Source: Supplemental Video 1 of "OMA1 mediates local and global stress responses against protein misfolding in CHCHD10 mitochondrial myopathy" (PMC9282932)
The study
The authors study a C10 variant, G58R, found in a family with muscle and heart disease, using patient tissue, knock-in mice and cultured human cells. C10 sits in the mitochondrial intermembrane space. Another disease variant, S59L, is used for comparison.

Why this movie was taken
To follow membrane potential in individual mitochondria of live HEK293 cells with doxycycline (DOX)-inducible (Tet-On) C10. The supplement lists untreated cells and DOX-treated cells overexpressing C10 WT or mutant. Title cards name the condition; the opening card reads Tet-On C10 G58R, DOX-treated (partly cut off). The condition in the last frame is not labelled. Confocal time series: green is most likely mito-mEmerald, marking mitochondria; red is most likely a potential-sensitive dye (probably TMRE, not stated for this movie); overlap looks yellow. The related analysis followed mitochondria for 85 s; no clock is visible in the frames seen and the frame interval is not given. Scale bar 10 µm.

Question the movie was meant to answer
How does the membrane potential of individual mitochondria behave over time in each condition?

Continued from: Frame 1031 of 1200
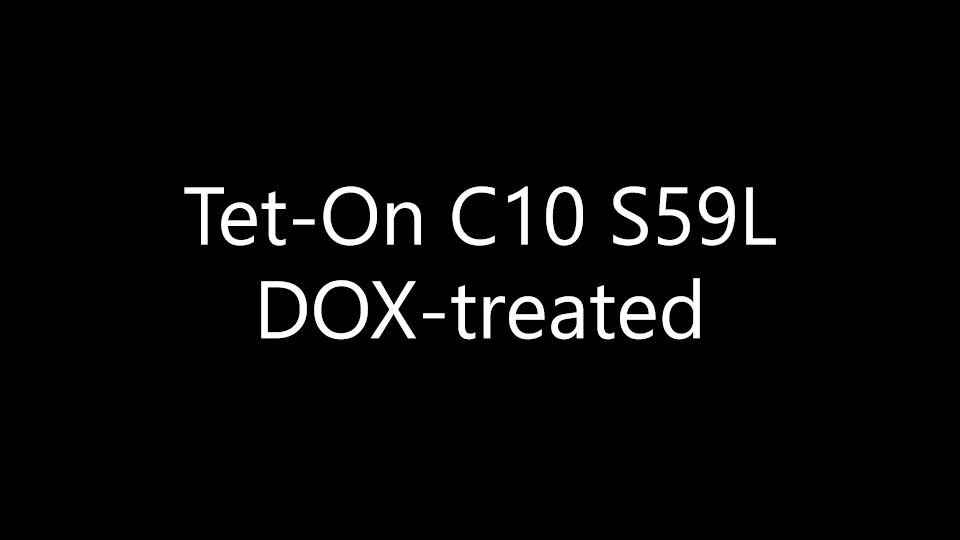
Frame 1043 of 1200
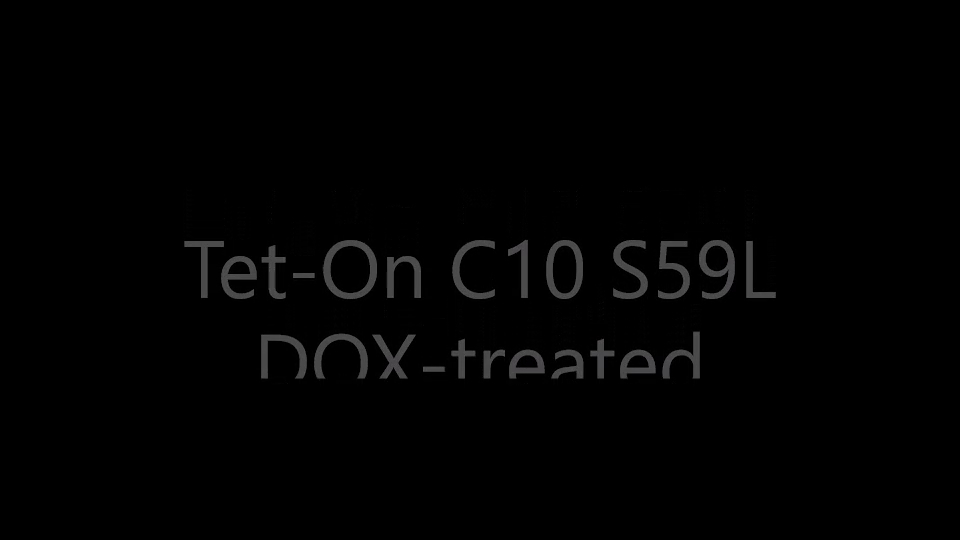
The mitochondria of the S59L cells are still not in view: only their condition card fades and slides away, an editing transition that says nothing about their membrane potential or network shape.

If S59L mitochondria show dips like those of G58R, the dye alone will not tell which pump restores the potential, the respiratory chain or ATP synthase in reverse. Blocking ATP synthase with oligomycin would help: refilling that stopped would point to reversal, and refilling that continued to respiration. The test has a catch, because in mouse myotubes oligomycin itself makes single-mitochondrion flickers more frequent (PMC4244163), so inhibitors of the respiratory chain would be needed alongside it.

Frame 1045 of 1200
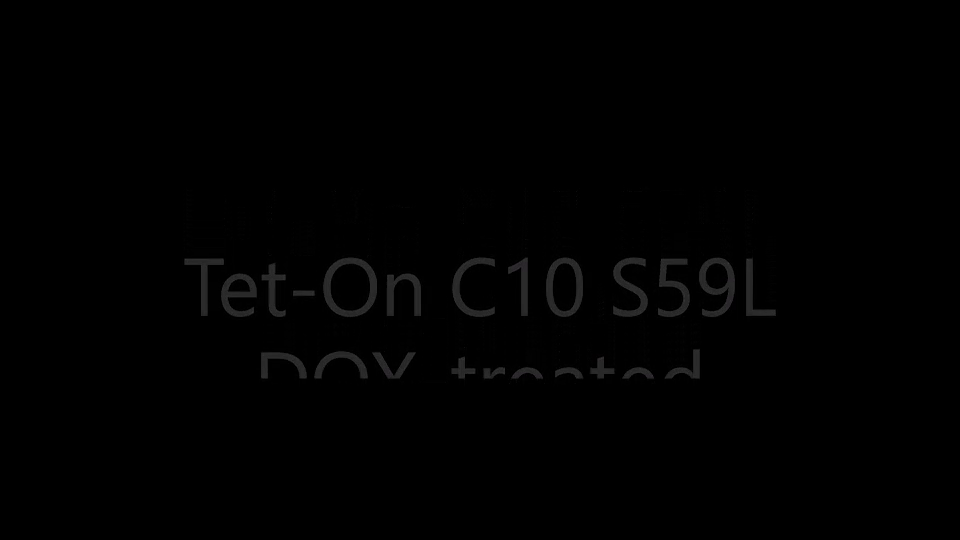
The mitochondria of the S59L cells are still out of view: only their condition card fades further, and brightening brings up no mEmerald or potential-dye signal. The darkness is editing, so it says nothing about depolarisation or network shape.

One more cause of single-organelle dips needs keeping in mind. In mouse myotubes, illuminating a TMRE-type dye generates oxidants that open the permeability transition pore and make mitochondria flicker, typically starting within 20 s (PMC4244163). Light alone is an unlikely explanation for the G58R dips if exposure was matched, because untreated and wild-type cells, filmed for the same number of images, hardly flicker; the dye-poor share of G58R mitochondria also did not grow during recording, and some were dye-poor in the first view. The mutant could still lower the threshold at which light triggers a leak. If S59L dips become more frequent as recording proceeds, light would be a stronger suspect.

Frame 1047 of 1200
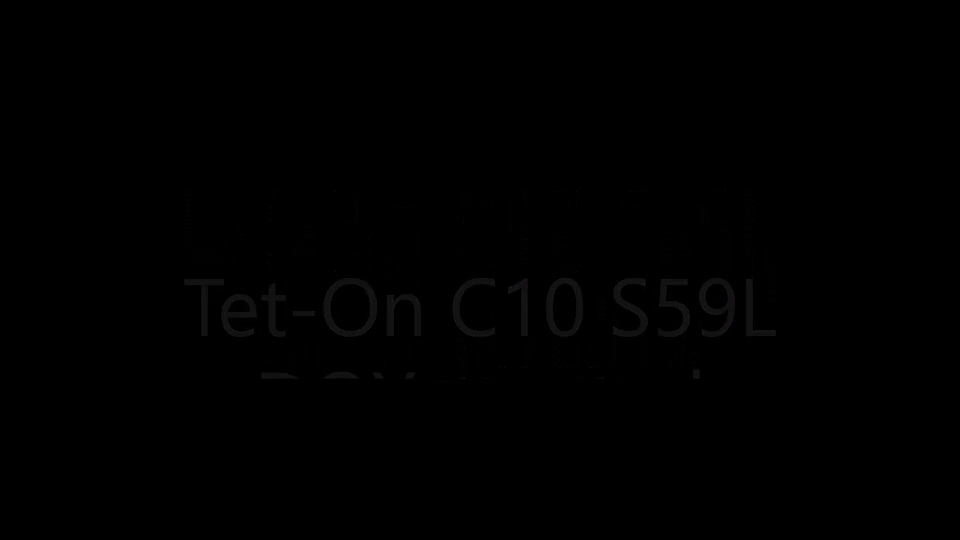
The mitochondria of the S59L cells are still out of view: their condition card is almost black, and strong brightening brings up no mEmerald or potential-dye signal, so this interval says nothing about membrane potential or network shape.

When they appear, the length of any dip will matter as well as its frequency. The potential drives presequence proteins into the matrix, so a dip should slow their import. In other cells, sustained depolarisation also blocks import of the kinase PINK1, which then builds up on the outer membrane and can mark the organelle for removal by mitophagy. That takes minutes or longer, so a brief dip would probably pass without it, whereas an S59L mitochondrion that stayed low, like the G58R rod, would be a better candidate. Neither reporter here shows PINK1 or mitophagy, so this remains a guess about consequences.

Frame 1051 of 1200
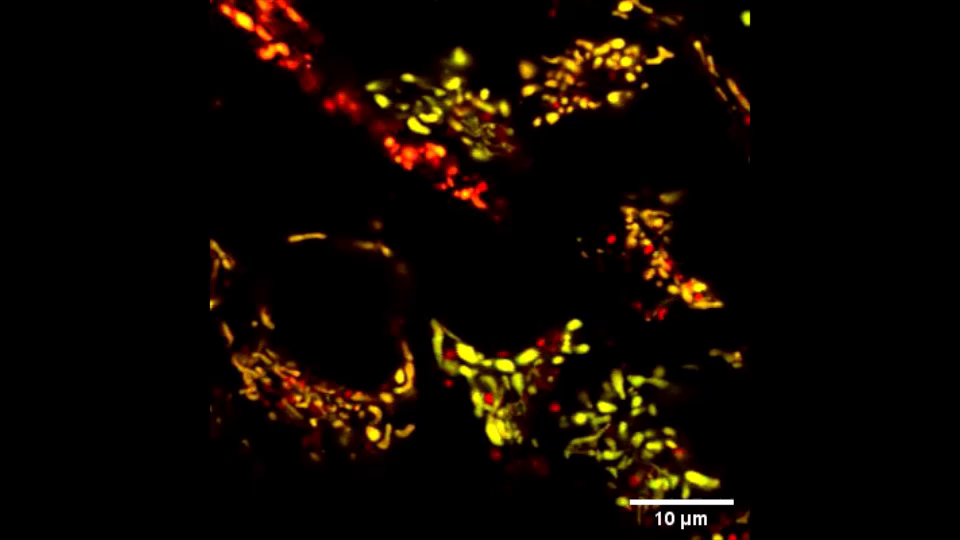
The mitochondria of these cells, S59L-expressing according to the preceding card, mostly hold the probable TMRE together with mEmerald, so most are polarised in this first view. The balance of the two differs mainly between cells. In the two lower cells with strong mEmerald nearly every mitochondrion is relatively dye-poor, the cell curving around a dark, probably nuclear, area has more dye for its mEmerald, and an elongated upper cell is dominated by dye throughout. Uneven mEmerald expression could explain this as easily as a cell-wide difference in potential; the same kind of cell-to-cell difference appeared in the wild-type field. The sharp loaded-beside-empty mosaic of G58R is absent here, although the upper central cell is mixed.

Many mitochondria are short rods, beads or swollen ovals, with thinner tubules persisting, especially around the presumed nucleus. Short mitochondria can therefore coexist with retained potential, as in the untreated cells; excess fission or OPA1 cleavage without a current dip could explain it, as could earlier brief dips. Separate round dye spots without mEmerald are again probably lysosomes. One frame cannot reveal whether these mitochondria flicker.

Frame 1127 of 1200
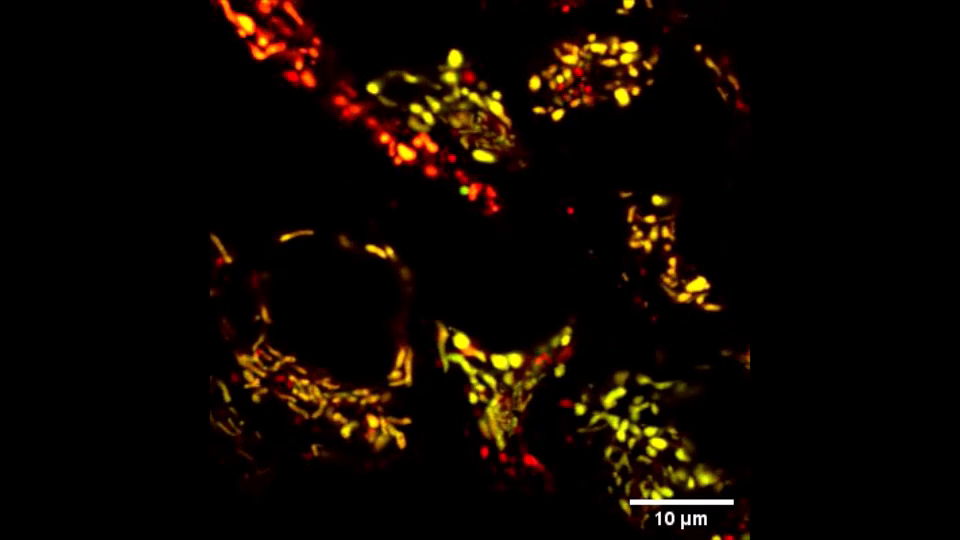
Most S59L mitochondria hold their membrane potential through this interval, without the frequent single-organelle loss and refilling seen with G58R. One genuine dip begins: a small bead near the lower tip of the dye-rich upper cell, already the most mEmerald-rich body there and loaded with the probable TMRE, loses dye in a single image step, roughly 3 s if the clip spans 85 s, while its neighbours stay loaded. It is still dye-poor at the end of the interval. Because the bead stays in place and keeps mEmerald, a sudden local leak is more likely than focal drift. Cells that began relatively dye-rich or dye-poor stay so, which fits a stable difference in mEmerald expression or in cell-wide potential. Partial dips in the brightest swollen mitochondria could be hidden by saturation.

If exposure matched, light alone is a less likely cause of the G58R dips, since flicker does not build up here. Swollen and short mitochondria persist with their potential intact, so altered shape does not require ongoing depolarisation. Thin tubules become clearer at the base of the triangular cell, through remodelling or a focal shift. Dye spots lacking mEmerald, probably lysosomes, move and gather below that cell.

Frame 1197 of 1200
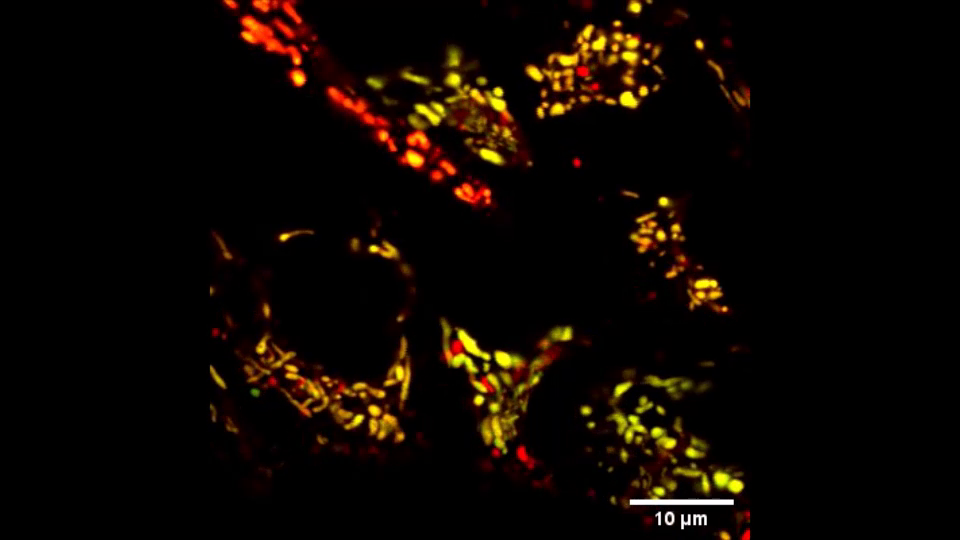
Most S59L mitochondria stay polarised to the end, but single organelles do dip. The bead near the lower tip of the dye-rich cell stays dye-poor for most of the interval, stretching into a short rod beside loaded neighbours, then refills in one image step just before the end, keeping its place and elongated shape. Counting from its loss in the previous interval, the dip lasted about 16 images, roughly 45 s if the clip spans 85 s. This complete cycle shows that the organelle could rebuild its potential once the balance of leak and pumping tipped back. Its strong mEmerald needs no special explanation, as it was bright before the dye left.

A second mitochondrion, at the lower fringe of the curved cell, keeps dye through most of the interval, pulls in from an angled shape to a bead, then loses most of its dye over the last few images while keeping mEmerald; whether it recovers is not seen. Isolated dips thus occur with S59L, but sharp dye drops are about six times rarer than in the G58R field and little above the untreated and wild-type fields. Thin tubules and swollen mitochondria both keep their potential, so shape alone does not predict dips. Several fields per condition would be needed to rank the variants firmly.

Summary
Mitochondria hold an inner-membrane voltage when proton pumping outpaces leak. Mito-mEmerald probably marks the organelles, and a TMRE-like dye reports voltage. The movie shows four conditions, each as 30 images; one image is roughly 3 s if a clip spans the 85 s of the analysis.

Untreated Tet-On G58R cells (frames 151–299) and doxycycline-treated cells expressing wild-type C10 (frames 451–599) kept dye in almost every mitochondrion. In induced G58R cells (frames 751–899), neighbouring mitochondria differed sharply from the first view, and single organelles lost dye while keeping mEmerald. Several refilled, the large curved one twice, but one thin rod stayed low to its last view. Because neighbours stayed loaded, the likeliest cause is an intermittent local leak that outran pumping and then closed.

In S59L cells (frames 1051–1199) most mitochondria stayed polarised. One bead went through a full dip and recovery, and a second lost dye at the end. Dye-to-mEmerald balance differed mainly between cells, which uneven mEmerald expression could explain. Short mitochondria occurred in untreated cells too, so shape did not require current depolarisation.

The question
The movie answers the question for one field per condition. Potential was steady in untreated and wild-type cells, unstable in single G58R mitochondria, and mostly stable with S59L. Sharp dye drops came about 20 times per thousand tracked image steps in G58R, against 2–3 in untreated and wild-type cells and about 3 in S59L. Frame 751 shows the G58R mosaic, frames 771–811 a loss and refilling, frames 801–807 a loss in one step, and frames 851–897 the lasting loss in the rod.

Untreated cells of the same line are stable, and so are drug-treated wild-type overexpressers. Doxycycline, extra C10 or imaging light alone is therefore an unlikely cause of the G58R dips, if dose, expression and exposure were matched. Replicate fields are not shown, the dye ratio is uncalibrated, and organelles move through focus.

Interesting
1. The thin G58R rod lost dye along its whole length while the swollen rod at its end, dye-poor before, refilled (frames 827–897). Each inner membrane may be one electrical compartment, isolated from its neighbour. I am moderately confident. Matrix photoactivation could map continuity, and cyclosporin A, which nearly abolishes light-induced flicker in myotubes (PMC4244163), could test whether the permeability transition pore opens.

2. Many swollen or short S59L mitochondria kept their potential, and untreated cells had many short ones. Shape change may therefore arise without ongoing depolarisation, perhaps through OPA1 cleavage, excess fission or the cells' normal state. I am fairly confident of the coexistence but unsure of the cause. OPA1 blots, OMA1 knockout and electron microscopy of cristae would test it.

3. One S59L bead lost its dye in one image step (frames 1107–1111), stayed low for about 16 images while stretching into a rod, and refilled in one step (frames 1187–1191). A second began to empty near the end (frames 1181–1197). I am confident that both are depolarisations, because each was loaded in place beforehand. Such long, square-edged dips suggest a leak that switches on and off. Counting them in many S59L, wild-type and untreated fields would show whether S59L raises their rate or they are background events.

